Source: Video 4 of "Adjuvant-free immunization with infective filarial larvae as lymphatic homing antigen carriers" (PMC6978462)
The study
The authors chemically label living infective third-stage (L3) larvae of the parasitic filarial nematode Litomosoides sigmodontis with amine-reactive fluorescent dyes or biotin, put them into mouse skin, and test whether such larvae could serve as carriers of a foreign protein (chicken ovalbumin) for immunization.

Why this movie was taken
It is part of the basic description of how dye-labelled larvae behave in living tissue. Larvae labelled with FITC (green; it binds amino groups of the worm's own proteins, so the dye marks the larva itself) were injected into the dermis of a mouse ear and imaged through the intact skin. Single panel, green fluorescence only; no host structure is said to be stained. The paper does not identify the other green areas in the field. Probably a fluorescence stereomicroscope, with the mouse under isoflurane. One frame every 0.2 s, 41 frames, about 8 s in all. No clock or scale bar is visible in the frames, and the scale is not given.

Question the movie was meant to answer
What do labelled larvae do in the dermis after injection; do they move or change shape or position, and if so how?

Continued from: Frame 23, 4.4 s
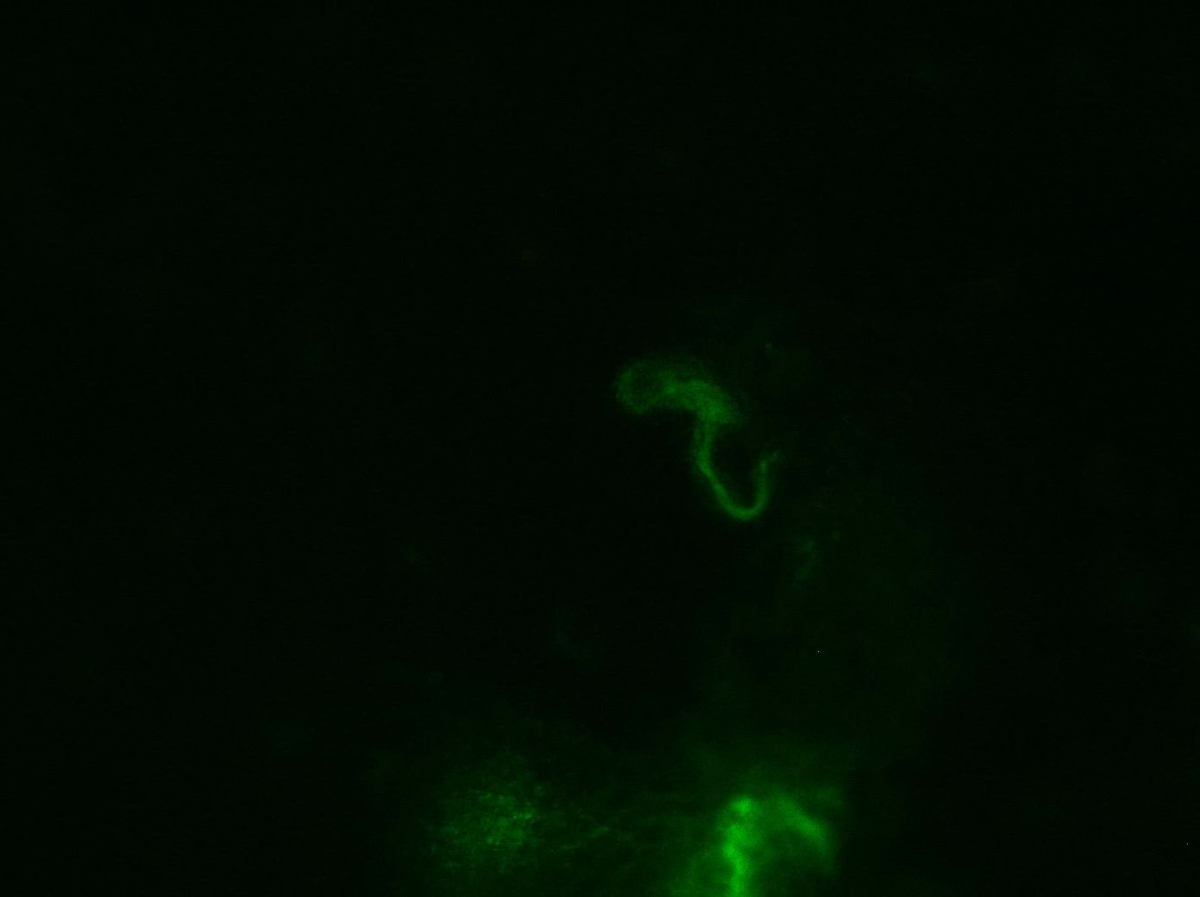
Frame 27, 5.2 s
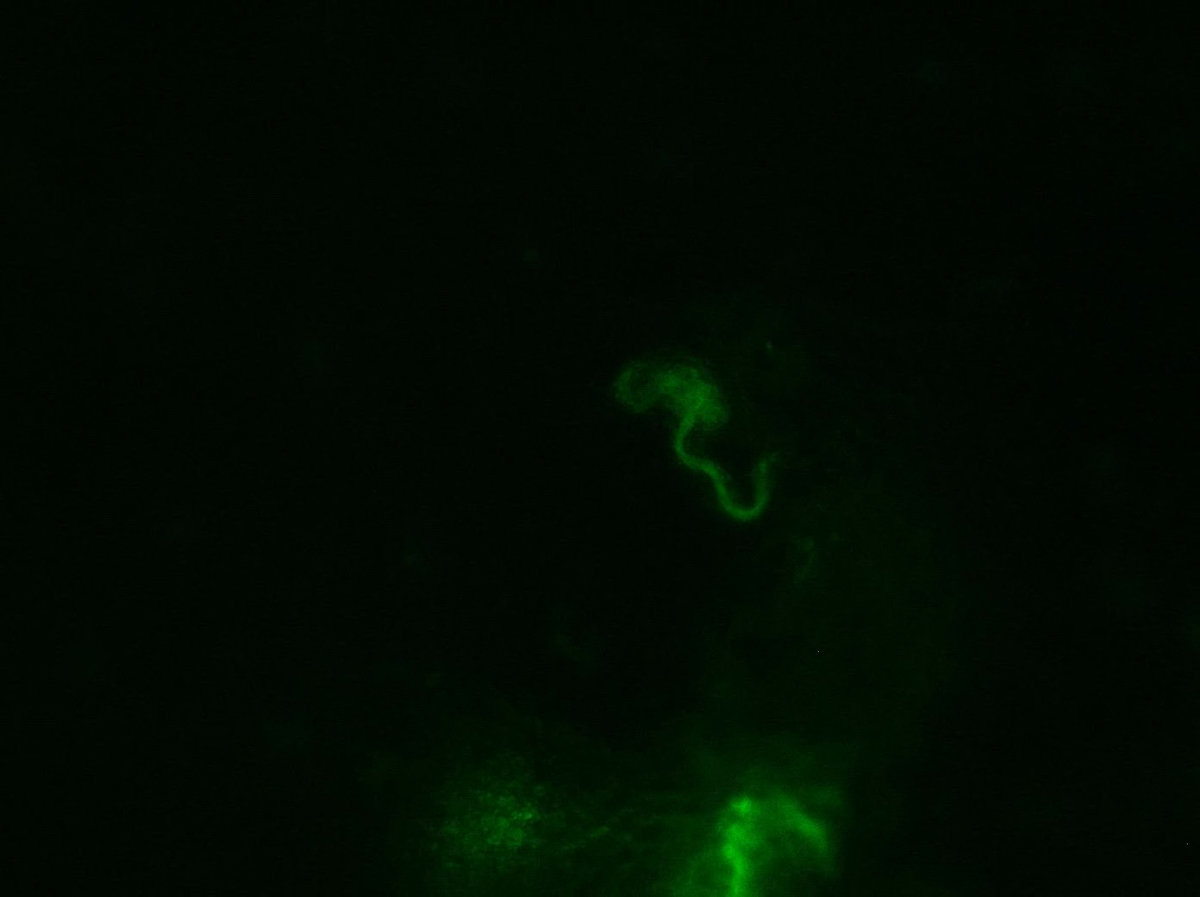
The larva deepens the bend between hook and coil into a smooth undulation and moves it along the body. From 4.6 s onward the slender stretch bows steadily farther from the hook tip, by about two body widths in all, and the bend turns the body through roughly 70–75° by 5.2 s, up from about 45°. The hook's near limb, almost straight before, gains an opposite bend by 5.2 s.

Muscle has probably shortened on opposite sides in these neighbouring segments, the pattern that makes a nematode sinuous. Measured along the body from the still hook, the main bend moves about two body widths toward the coil during these 0.8 s. This strengthens the impression that bends travel from hook to coil, as a wave of one-sided shortening passed between segments would make them do. Head and tail are not distinguishable, so the wave cannot be called forward or reverse.

The slender stretch also traces a longer path, so the coil may be feeding body out between two held ends and making it buckle. A segment rising into focus could equally add visible length. The hazy body thickens beside the exit and the coil's opening becomes less distinct, so the coil is rearranging too. The hook and the coil's outer turn hold their places: the larva still undulates without net travel.

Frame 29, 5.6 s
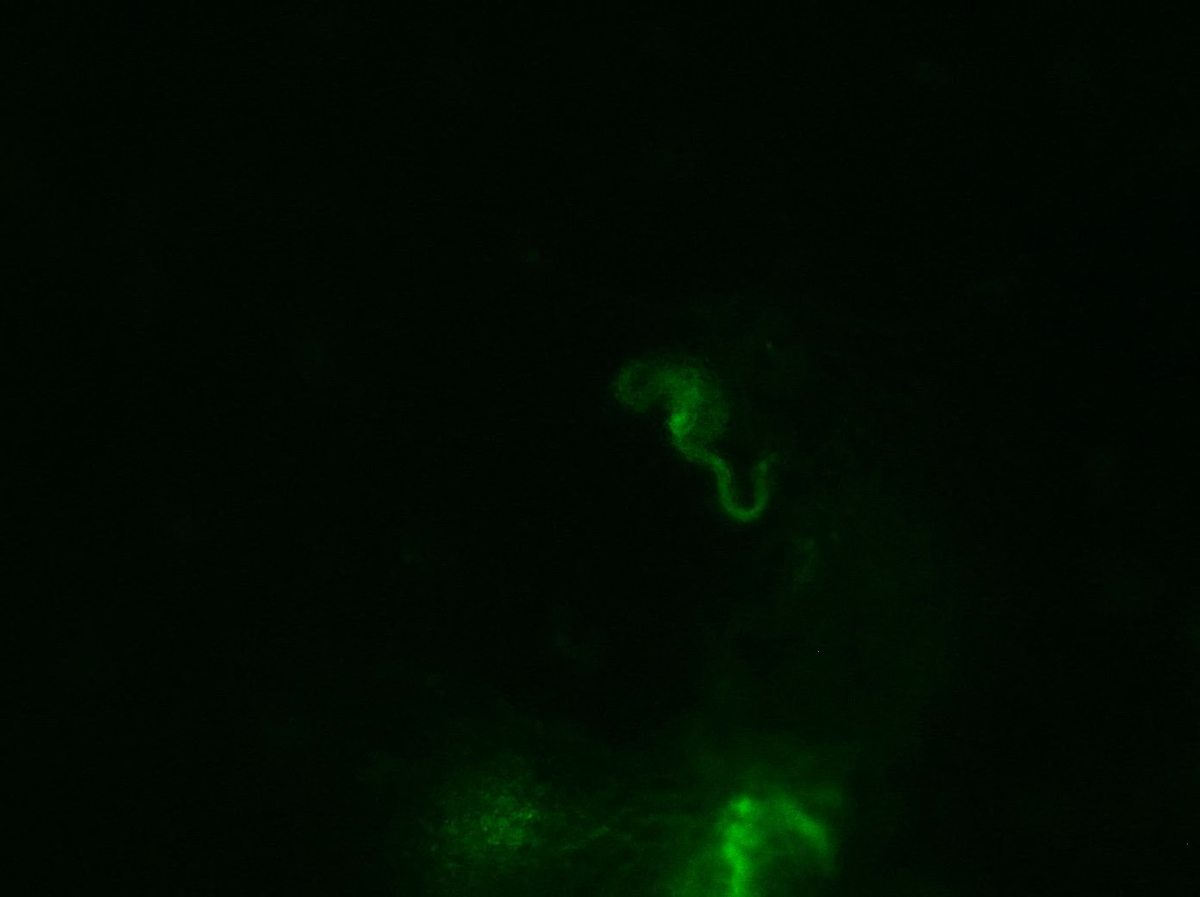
The larva folds its slender stretch tightly where it leaves the coil, probably bending partly in depth. By 5.4 s a compact bright spot forms at that exit, and it stays almost in place at 5.6 s while the wide bow collapses against the hazy body and its outermost point shifts toward the coil by one to two body widths. FITC is fixed to the worm, so the spot most likely marks body crossing itself or turned along the line of view, which stacks more labelled body in one place; a segment coming into focus could also contribute.

One-sided muscle shortening probably tightened this bend, which keeps moving toward the coil as it did before. The stretch blurs where it meets the coil, which favours a change of depth, although retraction of body into the coil remains possible.

The hook's near limb becomes more upright below a sharper kink, so bending is redistributed there too. The hook's curve and the coil's outer turn still hold their places, without net travel.

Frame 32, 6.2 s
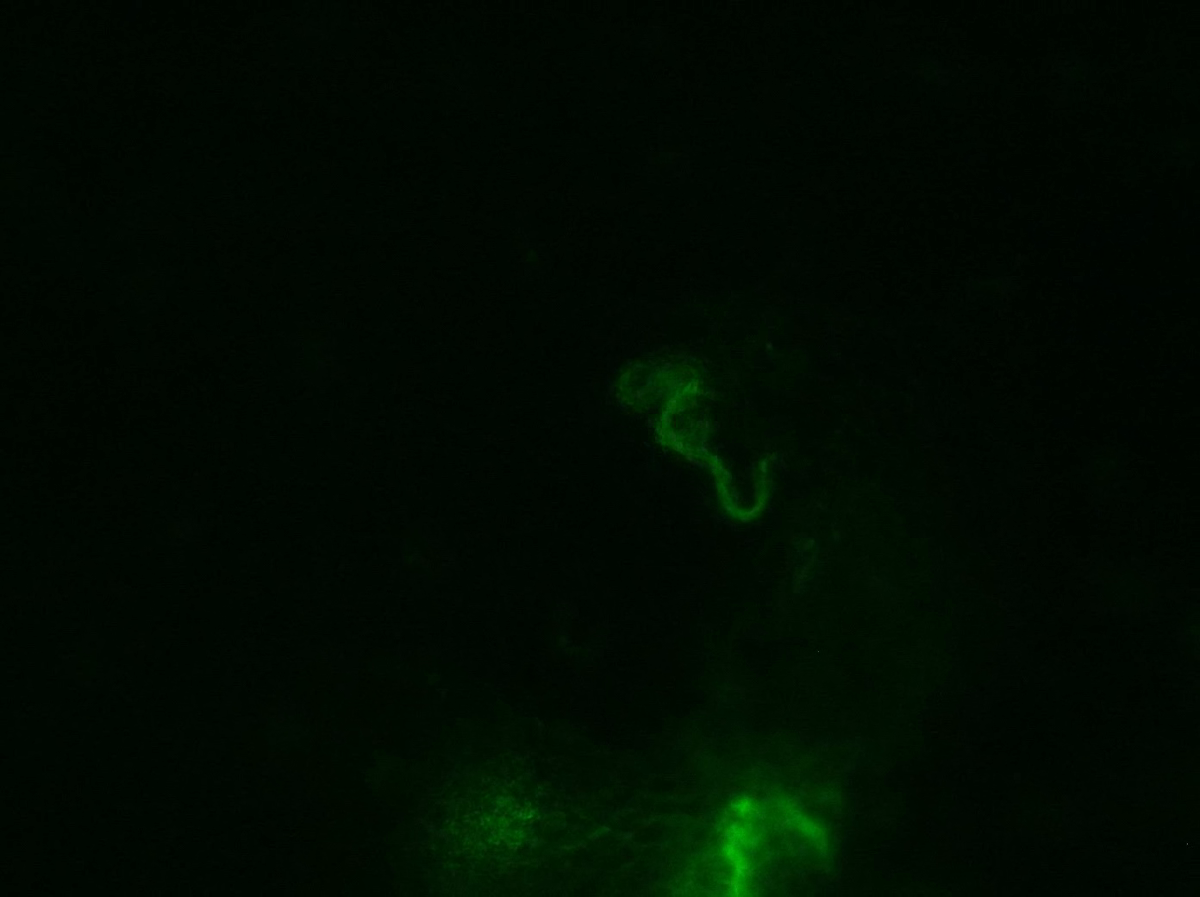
The larva unfolds the tight bend at the coil's exit, and its slender stretch returns to a smooth bow facing away from the hook tip. The compact bright spot weakens by 5.8 s and is gone by 6.0 s, as a C-shaped length of body comes into view; by 6.2 s it is sharper and lies about a body width farther from the hook tip. A signal that vanishes as the fold opens supports overlapping or end-on body rather than a patch of extra label.

Muscle on the inside of the fold has probably relaxed, with elastic cuticle and internal pressure helping to spread the curve. Active shortening on the opposite side could also contribute, and shape alone cannot separate the two. The haze inside the bow thins, and the traced path lengthens slightly, which fits body turning back into the focal plane, although release from the coil remains possible.

The kink above the hook does not relax with the fold: it stays sharp, turning the body through about 60°, so opposite bends persist side by side and muscle is probably still holding it. The hook's curve and the coil's outer turn stay put. The larva is again flexing between two steady regions without net travel.

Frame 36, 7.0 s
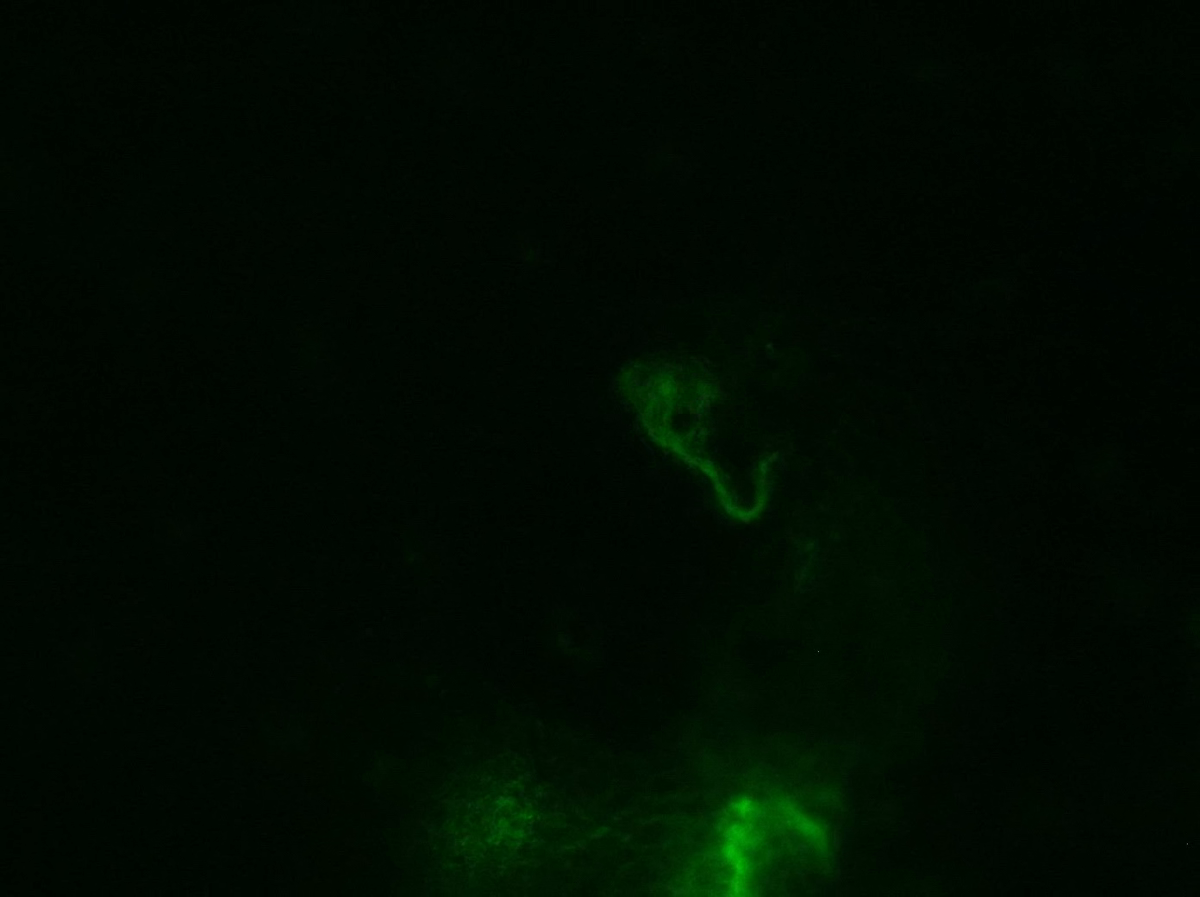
The larva shifts bending back into its coil while the stretch between coil and hook straightens. The kink above the hook starts to open at once: it turns the body through about 60° at 6.2 s, less than 40° by 6.6 s and about 30° at 7.0 s, leaving the slender stretch a nearly straight diagonal. Over the same time the C-shaped bow creeps steadily outward, by about a body width, and merges with the hazy body.

Muscle that held these opposing bends has probably relaxed or become more evenly active on both sides, letting the elastic cuticle and internal pressure straighten the segment. Within the coil, the haze inside the bow clears to a dark opening with a faint strand on its hook-facing side, while the older opening beside the outer turn fills in. The strands are therefore rearranging, probably partly in depth, and a new bright spot there by 7.0 s may again mark overlapping or end-on body.

The outer turn loses definition but keeps its approximate place. The hook opens only slightly and its tip stays put, so this reshaping still produces no net travel.

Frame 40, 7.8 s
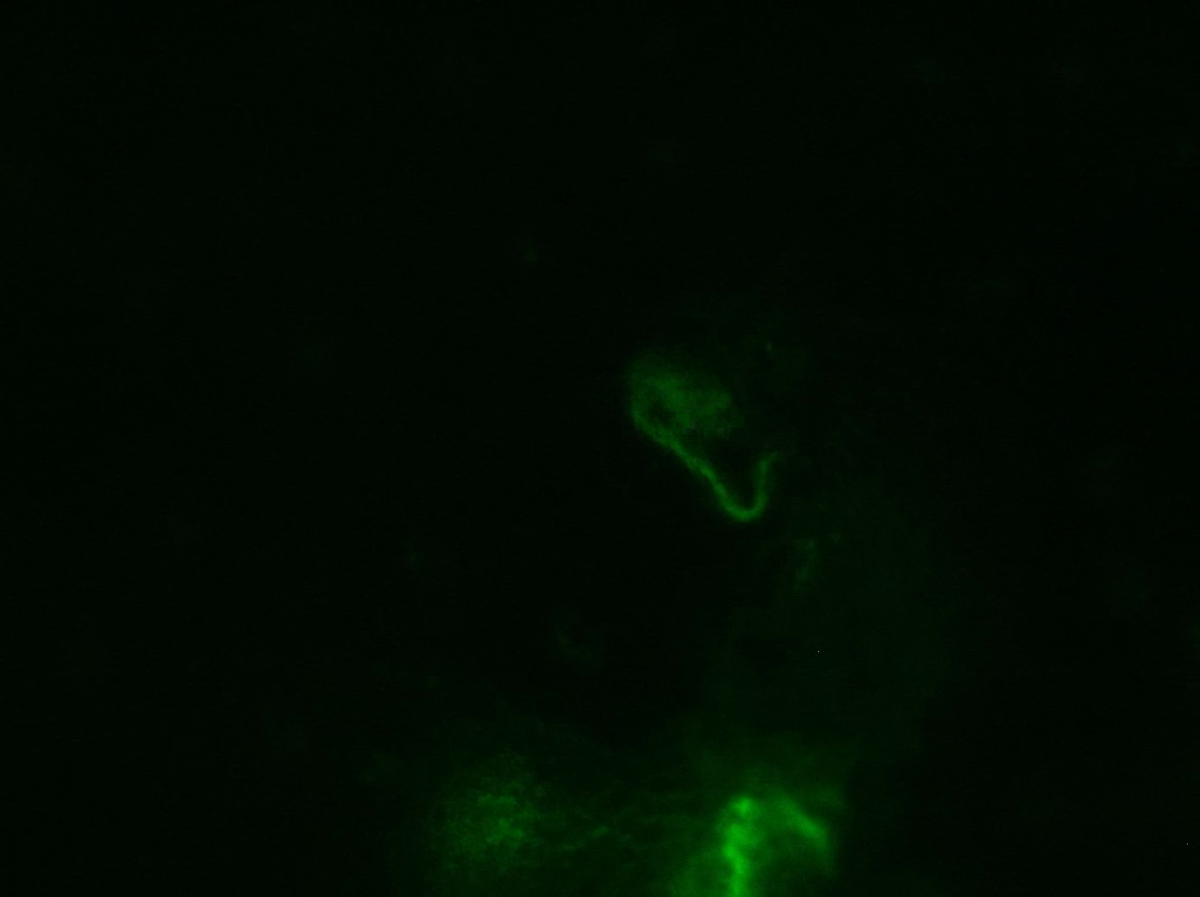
The larva rearranges its coil once more, gathering the hazy strands toward the hook side while the stretch below straightens further. At 7.2 s a strand on the hook-facing side clearly rims the dark opening; over the next 0.4 s that strand bulges toward the hook tip and the opening flattens, and by 7.8 s it has filled in. Meanwhile a second opening beside the coil's far edge, small at 7.2 s, widens until it is the only one left, and the slender stretch now curves smoothly around it into the coil. The bright spot also fades, consistent with overlapping or end-on body turning away.

Body-wall muscle is probably moving the bend between coiled segments, with rotation in depth contributing. The far outer turn blurs and its edge moves inward by about a body width, a shift like the smaller one near 2.6 s, so this turn is not a fixed anchor, although defocus could contribute.

The hook and its tip still hold their place. Over nearly 8 s the labelled larva has remained vigorously motile in the dermis, coiling and flexing without visible net travel; whether it migrates over longer times cannot be judged here.

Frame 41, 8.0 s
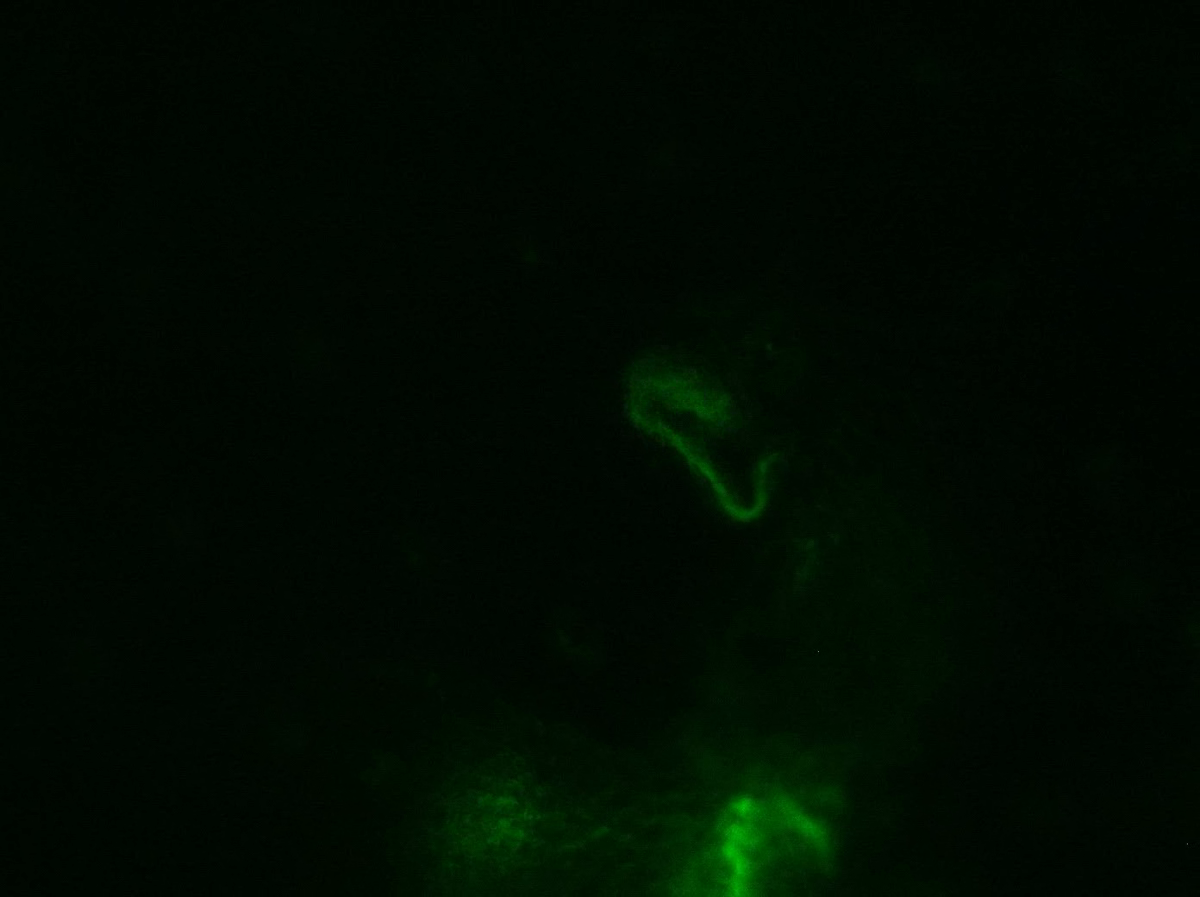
The larva opens its coil in a single 0.2 s interval, another quick stroke at the end that has been active throughout. The small opening beside the outer turn lengthens into a gap that reaches the space facing the hook. The haze that had closed off that side clears, and the strands gather into a better-defined, slightly arched arm with a blunt visible end.

Body-wall muscle has probably lifted a strand away from the slender stretch or rotated it behind the arm. A change of depth could produce the same clearing, and the blunt end may be body leaving focus rather than the worm's tip.

The slender stretch blurs slightly where it joins the coil, while the hook and its tip remain in place. The larva is thus still actively reshaping itself in the last frame, with no visible net travel over these 8 s. What holds the hook, matrix or steady muscle tone, remains unresolved.

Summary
A nematode larva moves by shortening longitudinal body-wall muscle on one side against pressurized body fluid and an elastic cuticle. FITC bound to the worm's own proteins traces the result. The larva began with a hook at one end and a coil at the other (0.0 s). The bend in its middle passed toward the coil, which closed into a hairpin by 2.2 s and spread into an arch by 3.2 s. The middle then swung toward the hook tip in one continuous stroke, starting slowly near 2.8 s and fastest at 3.2–3.8 s, while the loop reopened. A new bend formed just above the hook (4.0–4.4 s), deepened (5.2 s) and moved along the body to the coil, reaching it as a tight fold at 5.4–5.6 s and a C by 6.2 s. The middle straightened again by 7.0–7.8 s, and the coil opened at 8.0 s. The hook's curve and tip stayed within a small fraction of a body width throughout, although its near limb leaned by up to a body width and the faint end beyond the tip dimmed and brightened, perhaps by moving in depth. Some changes at the coil probably include rotation or depth too. Muscle activity is inferred from shape, not measured.

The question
Labelled larvae can remain alive and motile in the dermis: this one undulated, coiled and swung its middle, while nearby unidentified bright areas stayed still and so show no sign of other moving larvae. Compare 0.0, 2.2, 3.8, 5.2 and 7.0 s; the fastest stroke is at 3.2–3.8 s. It changed shape but did not visibly travel. The movie also shows partly how it moves: bends arise above the hook and pass toward the coil, about six body widths between 4.0 and 6.4 s. Because head and tail cannot be told apart, this may be a forward or a reverse wave. One larva over 8 s cannot show whether labelled larvae migrate, or whether labelling alters their motility. The authors report that constant blue light kills FITC-labelled larvae after about 15 s; movement did not visibly fail here, but light could still have affected it.

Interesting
1. The hook stays still while the rest bends (all frames). Matrix may grip that end, or its muscle may hold steady tone. The stillness is clear, the cause is not. Imaging collagen by second-harmonic generation, and comparing larvae in gels of different stiffness, would help separate these.

2. Bends pass along the body without net travel (0.0–2.0, 4.0–6.4 s). The larva may lie in a fluid pocket left by injection: in earlier work most larvae stayed in such pockets and could not propel themselves directionally without matrix (PMC6603047). Larvae in the dermis itself also paused for long periods between short bursts of migration, so 8 s without travel does not prove a pocket. Host tissue is unstained; a co-injected fluorescent dextran could outline a pocket, and mite-delivered larvae would provide a comparison.

3. Postures recur after about 4.8 s: the coil with a kinked middle at 0.0 and 4.8 s, a bright overlap near the coil at 0.6–0.8 and 5.4–5.6 s, the arch at 3.0–3.2 and 8.0 s. A motor program could repeat, or a tethered body may have few available shapes. The resemblance is clear, but less than two cycles do not establish a rhythm. Minutes-long volumetric imaging with a less phototoxic dye, with posture analysis, could test it.

